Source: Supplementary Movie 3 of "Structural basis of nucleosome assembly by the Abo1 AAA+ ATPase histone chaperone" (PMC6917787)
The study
The authors use purified proteins, with no cells, to ask whether Abo1, a fission yeast AAA+ ATPase that binds histones H3-H4, puts these histones onto DNA or takes them off. One method is the single-tethered DNA curtain: lambda DNA molecules are anchored by one end to a lipid bilayer, lined up at a chromium barrier and stretched by buffer flow. TIRF microscopy sees only the thin layer near the surface; when flow stops, DNA recoils out of it.

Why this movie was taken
It is the sample without Abo1, for comparison with a movie in which Abo1 is added afterwards. Cy5-labelled H3-H4 (red; Xenopus histones) was pre-mixed with yeast CAF-1, a well-known H3-H4 chaperone, incubated with the DNA for 15 min and washed for 5 min. Only the Cy5 channel appears to be shown; DNA itself is not shown in a separate colour. Single panel; no labels, clock or scale bar. Frame interval and the times of any flow switching are not stated.

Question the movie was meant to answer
Is Cy5-H3-H4 signal present on the DNA after incubation with CAF-1, and does any signal depend on flow?

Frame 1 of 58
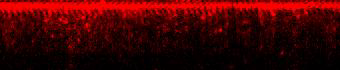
This is a purified chromatin-assembly system. Each lambda DNA is held by one end in a fluid lipid bilayer, and flow pushes the tethered ends against the chromium barrier and stretches the rest downstream. H3-H4 is strongly basic and sticks readily to DNA, so a chaperone shields it and guides its deposition. In other work, yeast CAF-1 binds one H3-H4 dimer, yeast or Xenopus alike, and two complexes meet on DNA to place a tetramer [PMC5404915]; in cells this is coupled to replication through PCNA. Here CAF-1 has had 15 minutes to act, and Abo1 is absent.

After the wash, Cy5-H3-H4 remains on the surface. It forms an intense band along the barrier and a weaker, speckled, finely striped zone running downstream, as expected if histones sit at many sites along parallel, extended DNAs. The zone fades away from the barrier, probably because tension falls toward the free end, which wanders farther from the surface. It then drops to near background, probably where most DNAs end; one faint line, on the side opposite an isolated far spot, continues past that limit. The bright band may combine DNA near its tethers with histones stuck to the barrier or bilayer.

Flow is probably on, but one frame cannot prove it. Histones carried by DNA should leave the TIRF layer when flow stops and return when it resumes; adsorbed histones should stay. Cy5 alone cannot separate deposited tetramers from histones still held by DNA-bound CAF-1.

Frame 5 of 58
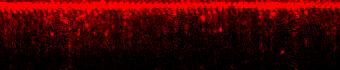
The histone-DNA system holds steady over this interval. The H3-H4 population stays spread along the zone downstream of the barrier, so there is no sign of the DNAs recoiling out of the TIRF layer; flow was probably unchanged. The far part of the zone looks slightly dimmer, but the difference is close to the flicker between frames, so neither histone loss nor bleaching can be claimed.

Two kinds of signal are separating. Several discrete spots, including an isolated one far downstream, keep their positions throughout. These may be H3-H4 clusters stuck to the surface, or histones held firmly at one site on a stretched DNA. The fainter speckle changes from frame to frame, as expected if histones ride on DNAs that fluctuate thermally in and out of the evanescent field, although noise and compression contribute. No spot clearly travels along a DNA, so sliding is not seen. A flow stop is still needed to tell DNA-bound from adsorbed histones.

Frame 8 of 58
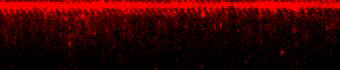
The DNAs may be starting to relax, carrying their histones toward the barrier and out of the evanescent field. The H3-H4 zone holds through most of the interval, then dims in the last step. Several discrete histone spots fade or disappear, and two that can still be followed, at different distances from the barrier, shift slightly toward it. The isolated spot far downstream stays put, so stage drift or defocus is a poor explanation.

Movement toward the tether with loss of signal is what falling flow would produce: thermal motion coils the DNA once drag no longer stretches it. Histone release or bleaching would not move the remaining spots. With only one frame of this, a flow stop is probable, not proven.

This refines the earlier note: some spots that seemed fixed are probably H3-H4 on DNA, while the immobile one is more likely stuck to the surface. If so, the signal should return when flow resumes.

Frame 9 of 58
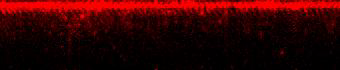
The DNAs keep recoiling toward their tethers, and their H3-H4 goes with them: the dimming of the last step continues into this one, so it was not flicker. The far and middle parts of the zone lose most of their speckle, while histones close to the barrier still give signal, and one patch there looks denser as that farther out fades. The movement itself can be followed: one histone cluster in the near half has come about a third of the way back to the barrier in two steps, dimming as it goes, whereas a cluster farther out has become too faint to follow reliably. The isolated spot far downstream stays in place, which supports its being stuck to the surface.

Loss from the free-end side is what relaxing DNA should produce: coiling gathers distant segments toward the tether and lets them rise out of the evanescent field. Bleaching or release would neither favour the far part so strongly nor carry a cluster toward its tether. Some histone release could still contribute, and only a return of signal with renewed flow would exclude it.

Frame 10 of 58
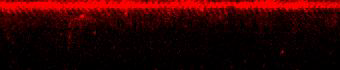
The DNAs continue to relax, and their H3-H4 signal draws back further toward the tethers. The middle of the curtain loses more of its scattered histone speckle and a few faint spots, leaving a shallower zone beside the barrier. Less signal disappears than in the last two steps, but only because less was left: the outer edge of the histone zone again retreats by about an eighth of its original reach, as it did in each of those steps. Recoil is therefore still under way.

The patch that looked denser last time has thinned, so it is not good evidence of histones accumulating there; its segments may have risen out of the evanescent field, or it was flicker. Within it, a bright spot near the barrier and a weaker one farther out hold position, as does the isolated spot far downstream. These histones are probably stuck to the surface. One faint streak along the flow direction lags behind: its end still lies well beyond the retreating curtain. It lies on the line that ran past the curtain's limit while flow was on, so it may be a longer DNA that needs more time to relax, or one held briefly at the surface. Histone release remains possible until flow returns.

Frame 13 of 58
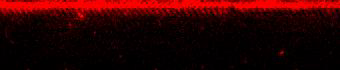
The DNAs now seem close to fully relaxed. The H3-H4 zone draws in a little more at the start of the interval, losing the last striped signal beyond the barrier's edge, then stays nearly constant as a thin fringe. This fits DNAs fluctuating as coils around their tethers, with most bound histones above the evanescent field. The core of the barrier band is saturated, but its upstream margin is not, and that margin keeps brightening while the downstream fringe dims. Some histone-carrying coils therefore probably gather at the barrier and spread to its upstream side once drag no longer pulls them away; the isolated spot does not shift, so stage drift is a poor explanation.

The streak along the flow direction holds its length for one more step, then shortens from its far end until only a faint spot on the tether side is left. That argues against a DNA stuck along its whole length; more likely, one histone-carrying DNA or bundle retracts later than the rest, because it is longer or was held briefly by the surface. The bright spot near the barrier and the isolated one far downstream remain, as expected for adsorbed histones. Renewed flow is still the decisive test.

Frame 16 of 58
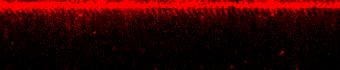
The DNAs appear to be stretching out again, carrying their H3-H4 back into the evanescent field. They stay relaxed for most of the interval, with histone signal confined to the fringe beside the barrier. In the last step the zone deepens across much of the curtain, and faint striped signal aligned with flow returns where it had faded. Renewed drag would do this: it pulls the coils downstream and holds them near the surface, starting with the segments close to the tether.

The rise spans many DNAs at once, and the wash left little free histone to bind, so re-extension is likelier than new deposition. It also weakens bleaching or histone release as the main cause of the earlier loss. Recovery is still partial, with the far part dark, and rests on one frame, so flow return is probable, not proven. The isolated far spot stays put throughout, as expected for histone stuck to the surface.

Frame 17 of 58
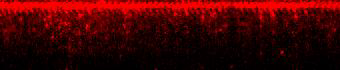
The DNAs are extending again under renewed flow, and their H3-H4 comes back with them. The rise seen in the last step continues and is much stronger, so it was not flicker: histone speckle and flow-aligned stripes now fill the curtain along the whole barrier, and the zone already reaches its earlier outer limit with about its earlier brightness. The isolated far spot holds its position, so refocusing or drift is a poor explanation. Several histone clusters reappear close to the sites they held before the recoil.

This is the test the earlier notes were waiting for. Most of the lost histones had been carried out of the evanescent field by coiling DNA, so release or bleaching was not the main cause. H3-H4 therefore stays on DNA through the wash and a relaxation cycle, and largely at the same places along it, though whether as deposited tetramers or still held by CAF-1 remains open.

Beyond the outer limit the surface is dark as before, probably because most DNAs end there. Re-extension takes about two frames against five or six for recoil, as expected if drag drives stretching while slow thermal coiling ends relaxation.

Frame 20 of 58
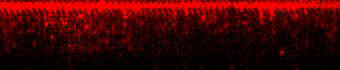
The DNAs have now finished re-extending, and flow appears to be holding them, with their H3-H4, inside the evanescent field. The histone zone fills in a little more near its far edge in the first step, mainly along the side away from the isolated spot, and then stays about the same. Stretching was therefore complete within a few frames, and drag now balances the DNA's elastic recoil.

The zone stops at the limit it had before the recoil, and beyond it the surface stays dark. The simplest reading is that most DNAs end there, since lambda molecules share one length; free ends riding high or carrying fewer histones could sharpen the edge. One line is an exception and continues past the limit, as it did before the recoil. It is the line whose streak was last to retract, so a longer DNA, or several joined end to end, is a reasonable guess.

Several histone spots in the near half of the curtain persist, changing shape and brightness. One jitters about its position without steady travel, so sliding is not seen; thermal motion of a DNA carrying a fixed histone would do this, though compression may contribute. No progressive loss appears, so H3-H4 remains stably associated under flow without Abo1.

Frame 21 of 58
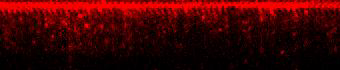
The curtain stays extended, and H3-H4 remains on the DNA, but the whole zone dims slightly in this step, by about 7% at every depth. It reaches as far downstream as before, so flow is probably still on and drag still holds the DNAs within the evanescent field. Relaxing DNAs would lose signal first from the free-end side, as in the earlier recoil, so this even dimming is not a new flow stop.

Two bright histone streaks next to the barrier also look slightly shorter and more broken up. A small settling of the flow, Cy5 molecules entering a dark state, bleaching or illumination flicker could each cause such a dip; the isolated far spot dims too without moving, which leaves an optical cause open.

Several discrete histone spots in the near half keep their positions while the fainter speckle between them rearranges. They sit where spots sat before the recoil and were missing during it, so these are mostly histones held at fixed sites on fluctuating DNAs; a bright spot near the barrier and a weaker one farther out stayed visible while the DNAs were relaxed and are probably adsorbed.

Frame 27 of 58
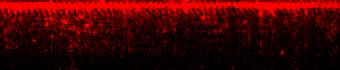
The curtain stays extended, and the DNAs keep their H3-H4 with no clear net change. The histone zone flickers in density but holds its outer limit, so flow is probably still on. The streaks beside the barrier that looked shortened last time are again as strong, which supports local fluctuation rather than the start of a recoil.

Three histone clusters close together in the near half hold their positions. One dims for a few frames and then recovers in the same place, which is not what unbinding or bleaching would give; a segment briefly moving higher in the evanescent field is likelier, though compression contributes. No cluster travels downstream, so drag is not visibly pushing histones along the DNA. The isolated far spot also brightens and dims in place, so its earlier dimming was flicker.

Without Abo1, then, H3-H4 shows no detectable loss over this stretch of flow, although slow exchange of a few histones would be missed at this contrast.

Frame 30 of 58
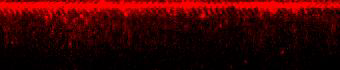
The DNAs may be starting to relax a second time, though the evidence so far is mostly one step. H3-H4 signal holds through most of the interval, then thins across much of the curtain at the end. The histone streaks beside the barrier shorten, and two of the three clusters in the near half weaken. The cluster farthest from the barrier also shifts slightly toward it, while the one nearest the barrier barely moves.

Falling drag would do this: histones farther from the tether retract more as DNA coils, and some rise out of the evanescent field. The isolated far spot holds its place, arguing against stage drift. However, faint signal still reaches nearly the earlier outer limit on one side of the curtain, so relaxation is at most beginning, and flicker or compression could mimic it.

If the shift continues, that cluster is on DNA rather than adsorbed. Histone loss cannot be inferred from this dimming.

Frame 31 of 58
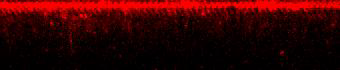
The DNAs are relaxing a second time, and their H3-H4 leaves the evanescent field with them: the thinning of the last step continues across the whole curtain, so it was not flicker. The middle and far parts lose most of their histone speckle and stripes, while signal remains nearer the tethers. Several clusters that can still be followed have moved farther toward the barrier. The isolated far spot keeps its place and does not dim, which argues against defocus or weaker illumination. As in the first recoil, loss from the free-end side fits drag falling as flow stops, with release or bleaching unlikely to act so quickly and unevenly.

One thin streak along the flow direction now stands out far from the barrier, at a site where a histone spot sat before. It lies on the same line as the streak of the first relaxation, the line that also reached past the curtain's limit under flow. The repeat makes a chance sticking event less likely; a longer histone-carrying DNA, or a bundle, that retracts late is the better guess, though a fixed sticky patch on the surface would also repeat. The similar course supports reversible, flow-dependent signal, though whether these histones come back again still has to be seen.

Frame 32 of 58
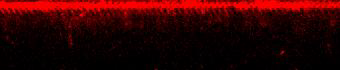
The DNAs continue their second relaxation, drawing more H3-H4 out of the evanescent field. The middle of the curtain loses much of its remaining speckle, and a discrete histone cluster in the near half, still distinct one step earlier, has faded. That cluster had already moved well toward the barrier in the two preceding steps, so it was riding on a coiling DNA and has probably risen out of the evanescent field, though unbinding cannot be excluded. What remains is mostly a shallow zone beside the barrier, much as in the first recoil.

The flow-aligned streak persists, so it was not flicker. It now looks broader and more continuous toward the barrier, while its far end has hardly retracted as the curtain around it drew in. A lag of this kind occurred on the same line in the first recoil. It fits a longer DNA relaxing slowly, or one caught for a moment at the same spot on the surface, though compression blurs its outline. The isolated far spot again stays in place, as expected for adsorbed histone.

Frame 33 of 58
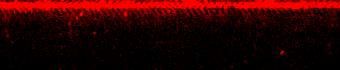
The DNAs are close to fully relaxed again, and the one that lagged behind is now following. The flow-aligned H3-H4 streak loses its far part in this single step, leaving a weaker, shorter trace on the tether side. Loss from the free end inward is how a late-relaxing DNA should look, and the streak on this line ended the same way in the first relaxation. A longer DNA, or one just let go by the surface, would both do this; histone release or bleaching is unlikely, because the signal on this line had returned with flow after the first recoil.

Elsewhere the histone zone thins a little more toward the barrier, a smaller change than in the preceding steps, as expected when recoil nears its end. Bright spots beside the barrier and the isolated far spot persist, probably adsorbed histones. A faint spot partway out brightens again at a site that also kept its signal through the first relaxation, so it too is probably histone stuck to the surface, fluctuating in brightness.

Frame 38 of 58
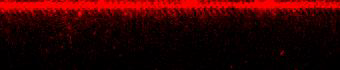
The DNAs stay relaxed for most of the interval and then probably begin to extend a second time, bringing H3-H4 back into the evanescent field. Through the relaxed phase, histone signal is limited to the fringe beside the barrier, as expected for coils fluctuating around their tethers, and the barrier's upstream margin brightens as in the first relaxation. In the last step the zone deepens along much of the barrier and faint flow-aligned stripes return, much like the start of the first re-extension. The isolated far spot neither moves nor brightens clearly, which argues against refocusing. The rise is still modest and rests on one frame, so renewed flow is probable, not proven. If so, the relaxed spell lasted about as long as the first, as a timed flow stop would give.

The faint spot partway out holds one position for several frames while dimming, as adsorbed histone would; the dimming could be bleaching or a small change in height. The lagging DNA's streak leaves only a weak, intermittent trace.

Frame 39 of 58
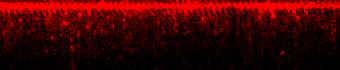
The DNAs are extending a second time and bring their H3-H4 back with them. The rise of the last step continues much more strongly: histone speckle and flow-aligned stripes now fill the curtain along the barrier out to about the earlier limit, with nearly the brightness they had before flow stopped. The isolated far spot keeps its place. Most histones have therefore survived two relaxations without Abo1, so CAF-1-loaded H3-H4 is held firmly, although a small loss would be missed.

Several discrete clusters reappear in the near half, including a bright one, at the sites they occupied before this recoil. New binding would have no reason to choose those sites, and the wash left few histones free, so these are histones returning on DNA. A thin streak also runs past the curtain's limit. It lies on the line whose streak lagged in both recoils and which reached past the limit in the earlier extensions, so a DNA longer than its neighbours, perhaps lambda molecules joined through their cohesive ends, is the likelier guess.

A bright spot beside the barrier, seen during relaxation, stands out less among the returning signal but is still there, barely displaced, as expected if it is adsorbed or very close to a tether.

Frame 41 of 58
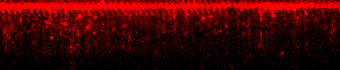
The DNAs complete their second extension, bringing a little more H3-H4 into the evanescent field. The histone zone fills in during the first of the two steps and then holds, reaching about the limit of the first extension. Flow-aligned streaks beside the barrier lengthen, and one on the side of the isolated spot now reaches mid-curtain. That isolated spot stays put and ends dimmer while the curtain stays bright, so stronger illumination or refocusing is a poor explanation.

Several clusters in the near half brighten with almost no shift in position. Their segments were probably already stretched and are now held closer to the surface; with little free histone after the wash, new binding is less likely. No cluster visibly slides with flow.

The thin line running past the curtain's limit flickers but persists, as it did in the earlier extensions, which suits a longer DNA better than one lying close to the surface for a moment. The similar reach and brightness after two cycles argue against large H3-H4 loss without Abo1.

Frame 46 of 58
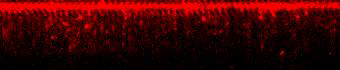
The DNAs stay extended under what is probably steady flow, and most H3-H4 stays with them. The histone zone keeps about the same outer limit throughout, and several clusters in the near half hold their positions, so this is not a third recoil, which would empty the curtain from the free-end side. No cluster slides downstream.

The histone streak that had reached mid-curtain beside the isolated spot loses its outer half within two steps, while its barrier end stays bright. A weak patch returns farther out along the same line at the end. That return favours a DNA segment moving in and out of the evanescent field over permanent histone loss, though compression makes such faint signal unreliable.

The curtain as a whole dims by about a tenth over the interval, on all sides, ending near the level it held through most of the first extension. A similar slight dimming followed that first re-extension and was reversed by the next one, so lasting histone loss is unlikely to be the main cause. Settling of the flow, or Cy5 gradually entering a dark state while excited, would fit better; slight bleaching may add to it. The isolated spot recovers its brightness in place, so its last dimming was flicker.

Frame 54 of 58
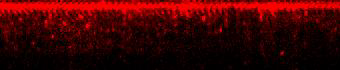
The DNAs stay extended and keep their H3-H4, with no clear net change. The histone zone flickers but holds its outer limit, and clusters in the near half stay at their sites, so drag is probably still balancing elastic recoil and no third relaxation has begun. A cluster close to the barrier changes shape and brightness around a nearly fixed position, again without sliding.

A faint histone spot in the near half brightens sharply in the last step, close to where it sat before. Its DNA segment may have dipped nearer the surface; new deposition is unlikely after the wash, and one frame cannot exclude flicker.

On the streak beside the isolated spot, the weak outer patch comes and goes and is absent at the end, so its return was weaker evidence for a moving DNA segment than I suggested. Slight bleaching or loss there remains possible, but the curtain as a whole shows no progressive H3-H4 loss without Abo1.

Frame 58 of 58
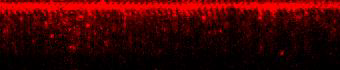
The DNAs stay extended to the end of the movie and keep their H3-H4. The histone zone holds its outer limit, so flow is probably still on, and no third relaxation begins.

Individual sites brighten and dim in place. The spot that brightened sharply last time weakens at once, so that was a brief fluctuation or flicker. On the streak beside the isolated spot, histone signal reappears at the outer site for two frames and then fades. That weakens my suggestion of permanent loss there and again favours a DNA segment moving within the evanescent field. A cluster farther out, on the opposite side of the curtain, also dims and then recovers at the same site. None slides.

Overall, Cy5-H3-H4 loaded with CAF-1 persists through the wash and two relaxation cycles, and most of its signal away from the barrier depends on flow, as expected for histones on DNA. The movie cannot show whether they are assembled tetramers, or detect slow loss of a few.

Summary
Lambda DNAs, tethered by one end in a lipid bilayer, are purified scaffolds for H3-H4 supplied with the chaperone CAF-1. Flow drag stretches them close to the surface, where TIRF excites the Cy5 on their histones; without drag, thermal motion coils them toward their tethers and mostly out of the evanescent field. The frame interval is unstated, so times are frame numbers.

From frames 1 to 7, H3-H4 lay along the extended curtain. The DNAs recoiled from about frame 8 to 13, losing signal from the free-end side first while histone clusters moved toward the barrier, and stayed relaxed to about 15. Signal returned from 16, was nearly complete by 17, and held to 29. A second recoil ran from 30 to about 34, relaxation lasted to 37, and re-extension from 38 to 40. The curtain then stayed extended to frame 58. In each relaxed phase the barrier's unsaturated upstream margin brightened, probably as coils gathered there. The two cycles have nearly the same length and course, as timed flow stops would give, but the switches are inferred from this behaviour. H3-H4 survived both cycles without Abo1: mean signal along the curtain in the three extended phases agrees within about 2%, and the last six frames are about 5% below the first six.

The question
Yes: Cy5-H3-H4 remains with the DNA after incubation with CAF-1 and washing, and about 70% of the signal beyond the barrier depends on flow. Frames 1, 27 and 58 show histones along the curtain; frames 13 and 35 show it nearly empty. Recovery at 16–17 and 38–40 makes bleaching or release a poor main explanation, while an isolated spot that stays put argues against defocus. In the paper's movie without Abo1 (Supplementary Movie 2, whose description names no CAF-1), the surface carries sparse spots and only a small flow-dependent part, which suggests that chaperone helps load the DNA, although its protocol and display scaling may differ. The answer is clear for presence and flow dependence, but only partial for assembly: histones could be deposited tetramers or still held by CAF-1. DNA is not shown separately, and slow loss of a few histones would be missed.

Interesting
First, the histone pattern is reproducible. Clusters return to within about 2 pixels of their old sites, some 4% of the extended length or less, after each relaxation, and the fine patterns of the three extended phases correlate at 0.75–0.86, against at most 0.16 when shifted sideways. Histones are therefore fixed along their DNAs and the DNAs keep their places at the barrier; none visibly slides. Preferred sequences or multi-tetramer clusters could set the sites. Confidence is high for immobility at this resolution, low for preference. Mapping positions on DNAs of known orientation and counting bleaching steps would test this.

Second, the curtain ends at the same limit in every extended phase, probably where lambda DNA ends. One line always runs past it, and its streak is the last to retract in both recoils (frames 9–13 and 31–34). It may be a longer DNA, such as lambda molecules joined at their cohesive ends, a bundle bridged by histones, or a DNA caught by one sticky patch. Confidence is high that the line is the same, low for its cause. DNA stain and a length measurement, with and without histones, would separate these.

Third, the curtain is about 7–10% brighter just after each re-extension than a few frames later (17–20, 40–43), and the next relaxation resets it. Bleaching or histone loss alone would not reset. Cy5 may recover from dark states while coiled outside the evanescent field, or flow may briefly surge on starting. Confidence is moderate for the effect, low for its cause. Varying laser power and logging the flow rate would distinguish them.

